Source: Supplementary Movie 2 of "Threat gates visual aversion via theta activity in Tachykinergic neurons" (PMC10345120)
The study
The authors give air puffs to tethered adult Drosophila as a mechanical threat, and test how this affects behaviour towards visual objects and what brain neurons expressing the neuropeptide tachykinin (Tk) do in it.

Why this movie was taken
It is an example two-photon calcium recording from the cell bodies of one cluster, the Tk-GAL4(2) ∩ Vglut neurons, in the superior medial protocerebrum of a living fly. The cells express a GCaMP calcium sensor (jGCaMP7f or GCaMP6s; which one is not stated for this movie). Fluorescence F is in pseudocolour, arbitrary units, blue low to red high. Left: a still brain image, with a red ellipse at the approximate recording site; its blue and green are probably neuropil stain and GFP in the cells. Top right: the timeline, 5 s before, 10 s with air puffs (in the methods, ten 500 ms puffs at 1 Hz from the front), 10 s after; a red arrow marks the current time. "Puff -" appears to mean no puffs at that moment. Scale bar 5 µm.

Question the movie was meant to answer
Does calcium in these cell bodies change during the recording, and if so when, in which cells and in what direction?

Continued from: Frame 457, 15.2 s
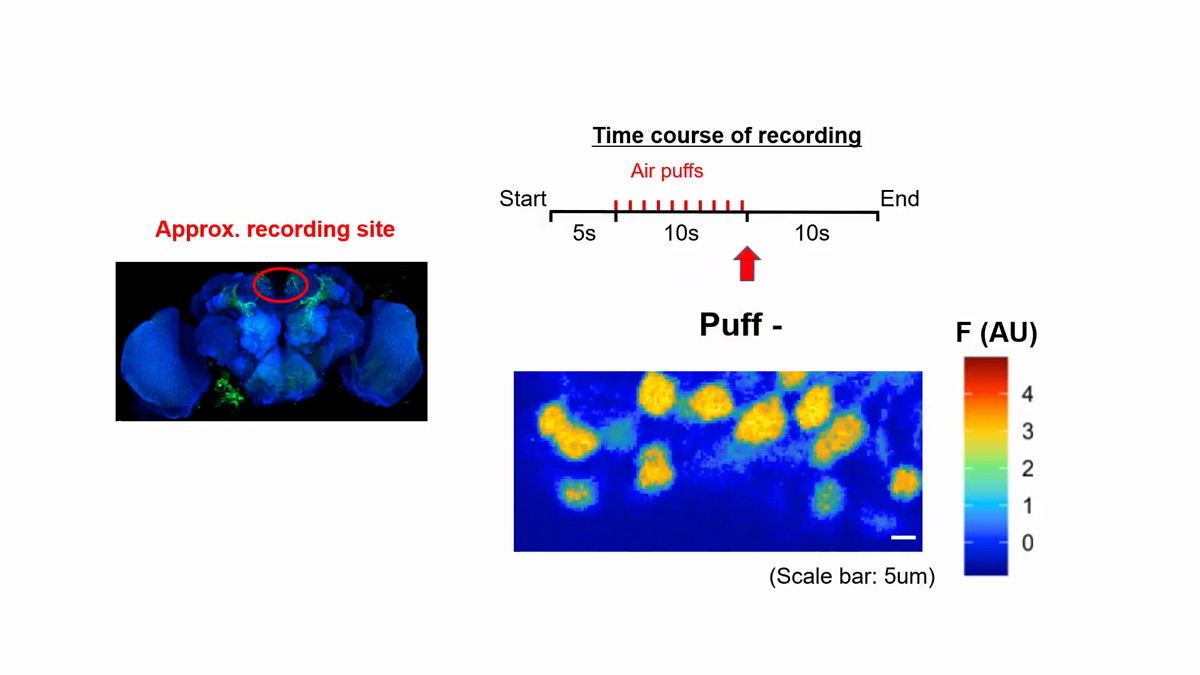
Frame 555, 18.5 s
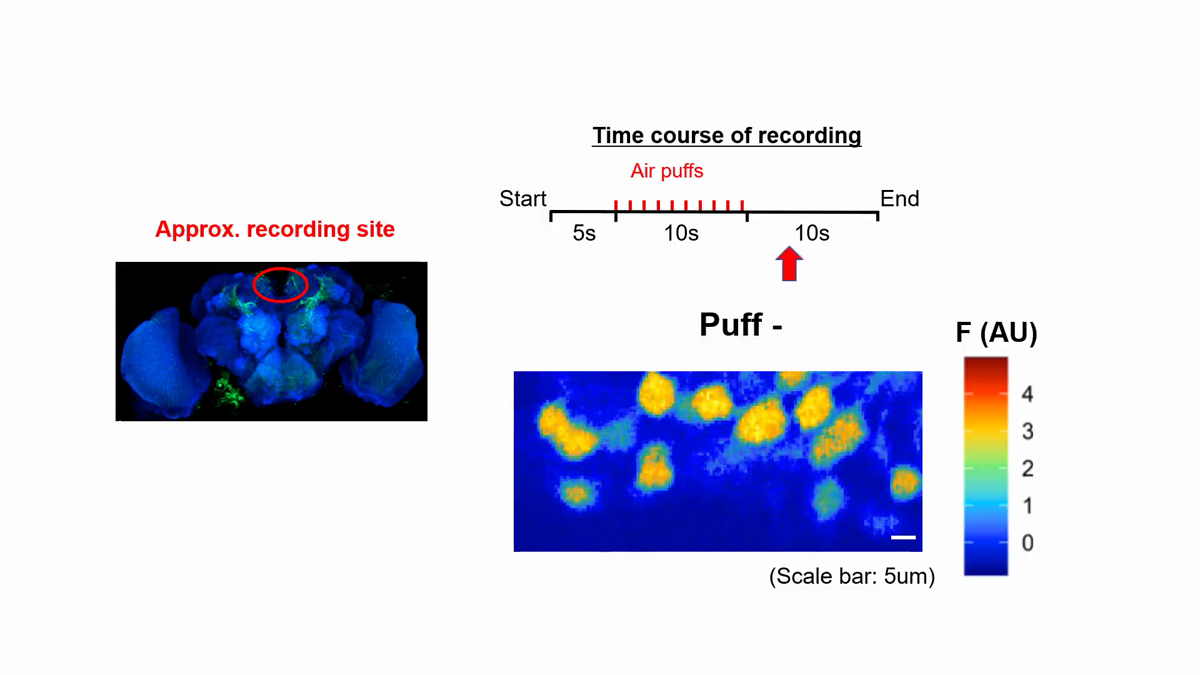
The Tk neurons keep responding in 1 s cycles after the label says the puffs have ended. Three more shared rises begin near 15.2, 16.2 and 17.2 s, and the lower-left soma and the faint soma below the elongated cells reach their highest levels at about 17.7 s. The cycles then stop. From about 18 s the dimmer somata begin to fall together, with the lower-left soma, the faint soma and the signal beside the left pair leading, and the elongated cells follow. The brightest somata hold near the top of the display range.

The movie therefore shows ten rises, starting near 8.1 s and ending near 17.7 s. Ten puffs at 1 Hz would produce just this pattern if they were delivered about 3 s later than labelled, which is probably the simplest reading. The neurons would then follow the threat promptly and sum its pulses. If the label is right, they would have to respond late and keep the puff rhythm for about three more cycles, for example through recurrent activity; the movie cannot exclude this.

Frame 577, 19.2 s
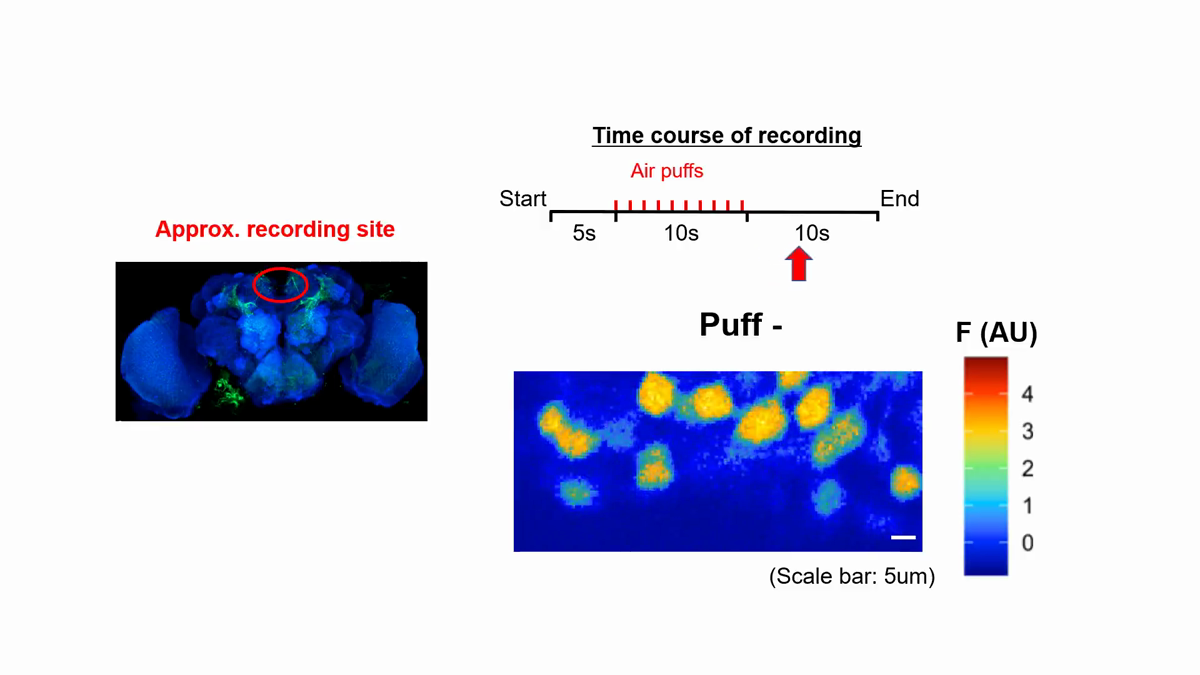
The Tk neurons are clearly recovering, as calcium removal outpaces entry. The fall that began near 18 s is now near its steepest and has lost its 1 s steps. The lower-left soma loses its bright core and does not regain it, the soma below the bright group dims, mainly in its upper half, and the elongated cells drop to a patchy, intermediate level. The left pair fades too, and the signal beside it weakens. The soma near the scale bar holds.

A smooth, shared decline right after the last rise fits input stopping and calcium being pumped out. The brightest somata barely change, but they may also be losing calcium while sensor saturation or the top of the display range hides it. The cells therefore need not differ in when their input ended. A small depth shift could contribute.

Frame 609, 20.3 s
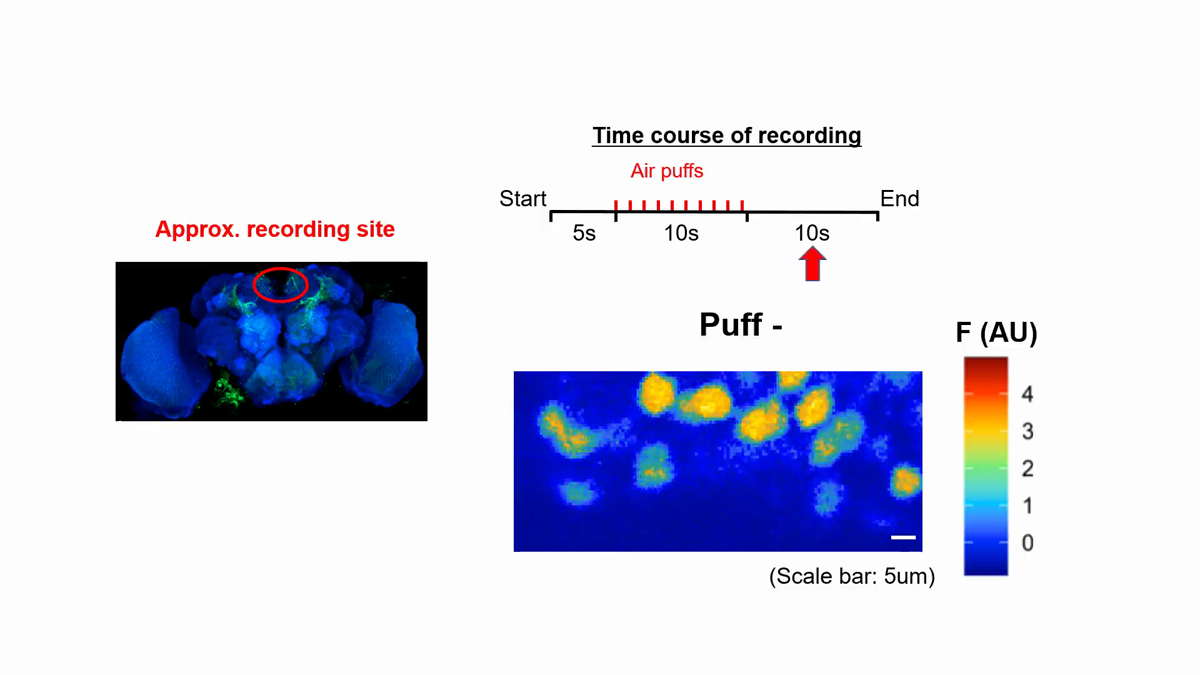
Recovery continues across the Tk neurons, with calcium removal exceeding entry in better-loaded cells too. The left pair thins to a patchy core, the soma below the bright group fades until only small patches remain in its lower half, and the elongated cells dim first at the end farther from the bright somata. The intermediate soma loses its right-hand part. The brightest somata lose only a little, and the soma near the scale bar changes little.

The loss is smooth and was fastest soon after it began, as passive clearance should be once input stops, so it does not require drive that persists and slowly wanes. Brighter cells seem to fade later, but a compressed or saturated scale would produce that order. Calcium should spread across a small soma quickly, so the uneven halves probably reflect overlapping cells or noise near a colour boundary.

The left half of the second bright soma brightens again as the others dim. Release from inhibition or a returning focal plane would both do this.

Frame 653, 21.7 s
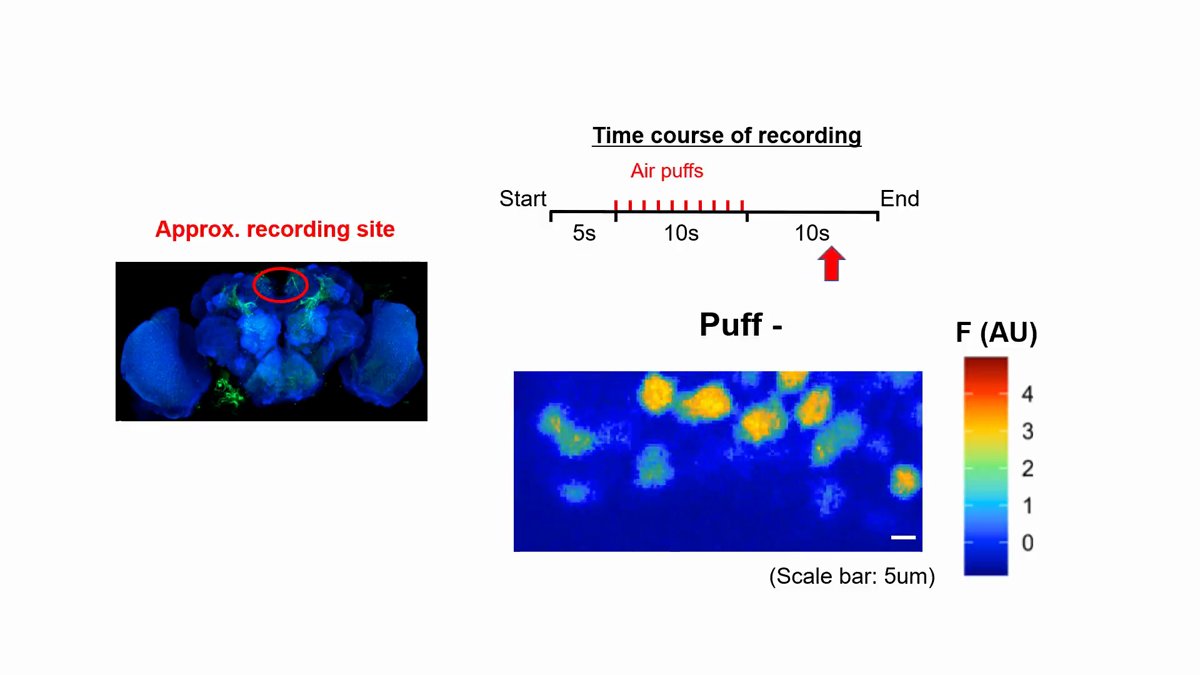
The Tk neurons keep clearing calcium, and the loss is now visible in brighter cells. The left pair loses its bright core until only small flecks remain, and the soma below the bright group loses its last bright patches by mid-interval. The elongated cells and the two faintest somata also fade. Late on, the intermediate soma shrinks to a smaller bright core, and the soma near the scale bar thins at its edge. The leftmost bright soma declines slightly, while the left half of the second one goes on recovering its brightness.

The weak signal beneath the bright somata fades too, as expected if neurites or out-of-focus cells share the recovery. The dimmer cells now lose signal more slowly than at the start of the fall, which suits extrusion approaching a resting level. Bleaching alone is a poor explanation, because the signal rose and held before falling. A depth shift could still contribute, especially to the second bright soma, and saturation may delay the visible decline of the brightest cells.

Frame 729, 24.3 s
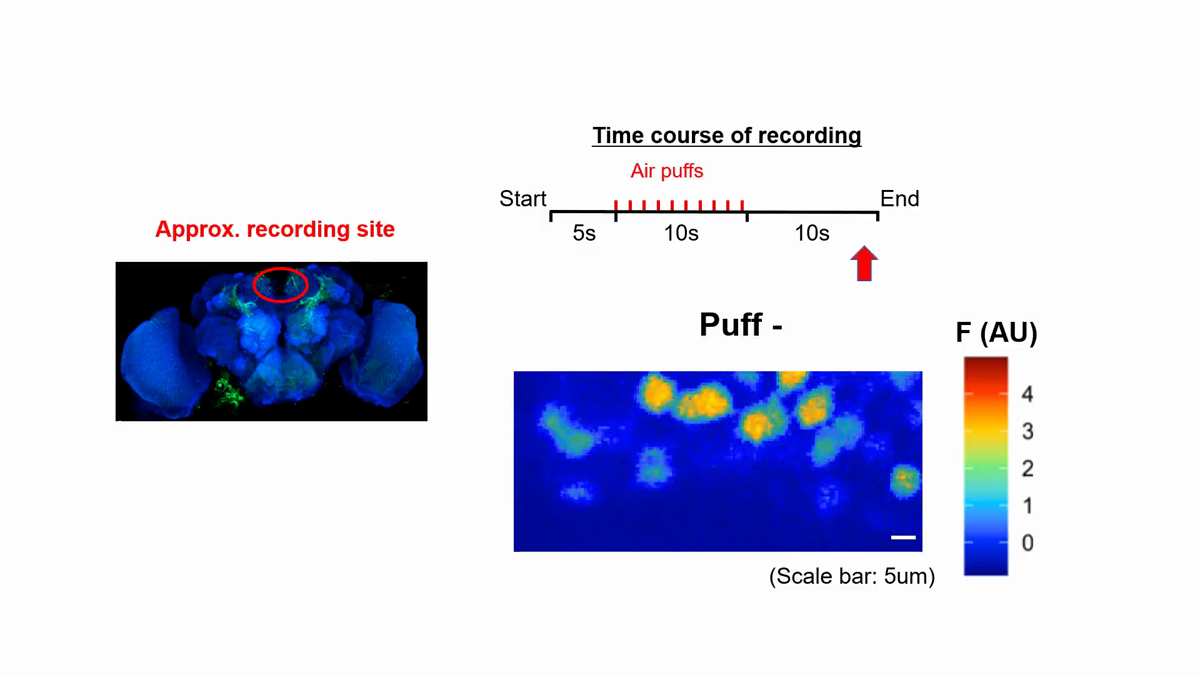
The Tk neurons are approaching rest, as calcium removal continues to exceed entry in most of the cluster. The soma near the scale bar, which resisted earlier, now joins: its bright core breaks into flecks and stays reduced. The left pair and the elongated cells lose their last bright flecks early, then fade more slowly, and the soma below the bright group dims gradually. The intermediate soma keeps only a smaller core, and the leftmost bright soma and the right half of the second one also lose brightness now.

The slowing loss in dimmer cells suits clearance approaching each cell's own resting level, and no responding cell rebounds. The cluster's excitation is therefore reversible within seconds. Somatic extrusion and sensor kinetics can explain this tail, so it is not evidence for drive that persists beyond the puffs. For comparison, calcium in threat-responsive dopaminergic neurons returned to baseline in less than 5 s after a similar puff train (PMC13739268). One recording without a no-puff control cannot exclude a response to the fly's own movement.

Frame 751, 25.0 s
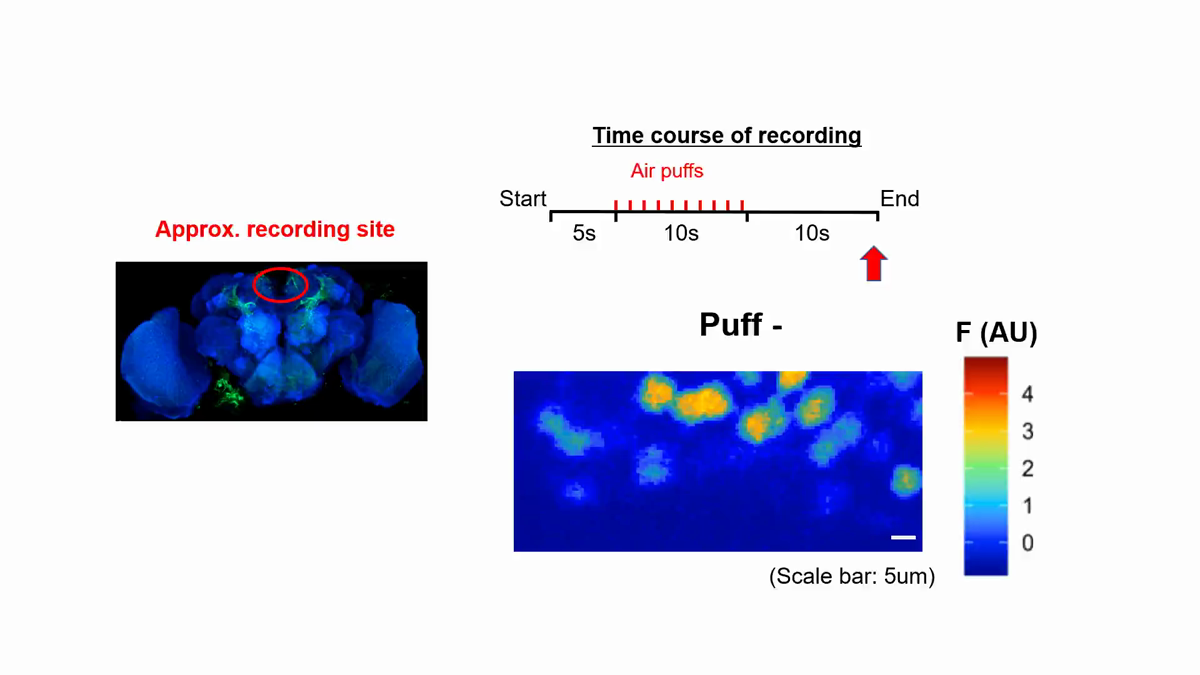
The Tk neurons are still clearing calcium as the recording ends, and the decline now shows in almost all the bright cells. The right-hand bright soma loses its core over about half a second and keeps only a few patches. The leftmost bright soma and the intermediate soma dim as well, the soma near the scale bar loses most of its remaining flecks, and the faint soma below the elongated cells sinks almost to background. The left pair and the soma below the bright group fade slightly, probably because they are nearing rest. The left half of the second bright soma instead regains nearly its starting brightness.

Most responding somata are now close to their level in the first frame, but all remain above their level just before the rise, so recovery is nearly but not fully complete. Most cells were therefore excited, while the second soma's left half and some edge cells changed in the opposite direction, through inhibition or a depth shift. Continued extrusion probably explains this late loss.

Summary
Tk-GAL4(2) ∩ Vglut neurons can probably release tachykinin and glutamate, so their firing could pass a mechanical threat on to visual circuits. GCaMP in their somata reports that activity only indirectly, through the balance of calcium entry and removal. The neurons dimmed gently but made no transient until about 8.1 s, 3.1 s after the puff label came on. Nearly all then brightened within the same quarter-second and loaded calcium in shared steps about 1 s apart. Ten rises can be counted, from about 8.1 to 17.7 s, three of them after the label ended. Their number and spacing match the ten 1 Hz puffs. The simplest reading is that the puffs reached the fly about 3 s later than labelled, and that the neurons follow each puff promptly and sum successive ones. From about 18 s signal fell smoothly, fastest in the first two seconds. By 25.0 s the cluster resembled its first frame but stayed somewhat above its level just before the rise.

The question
Yes: somatic calcium appears to rise in most cells and then nearly return. The 0.0, 8.6, 14.7, 17.7, 19.2 and 25.0 s frames show this. Gains are clear in the left pair, the soma below the bright group, the lower-left soma, the elongated cells, the soma near the scale bar, and also the leftmost bright soma, which soon reaches the top of the display range. The left half of the second bright soma, which separates from its bright right half, dims from about 9 s to 19 s and then returns; several edge cells show a similar dip, some after a brief rise, with less complete return. Inhibition or a slow depth shift could cause this. The image colours do not match the printed scale, so sizes cannot be read. Without a calcium-insensitive reference or a no-puff control, part of the cause remains uncertain.

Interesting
The 1 s steps are shared by separate cells and are absent before 8 s and after 18 s. I am confident that they occur, and moderately confident that the label leads the true puffs. If the label is right, the cells instead respond after three puffs and keep the puff rhythm for about three cycles. Recording the valve signal with the images, and single puffs or other rates, would decide this.

Calcium sums over successive puffs and clears over several seconds. In threat-responsive dopaminergic neurons of the same species, calcium also climbed steadily through ten 1 Hz puffs and returned in less than 5 s (PMC13739268). The cells start together, so their different times to fill or fade need not mean different thresholds; saturation could create that order. Voltage imaging or patch recording, with per-cell ΔF/F, would separate firing from slow clearance.

Some cells dim while their neighbours brighten. This could be inhibition within the cluster, or the brain shifting as the fly braces. I am sure of the opposite change, not its cause. Co-expressed tdTomato, volumetric imaging and simultaneous leg and abdomen video would test both.

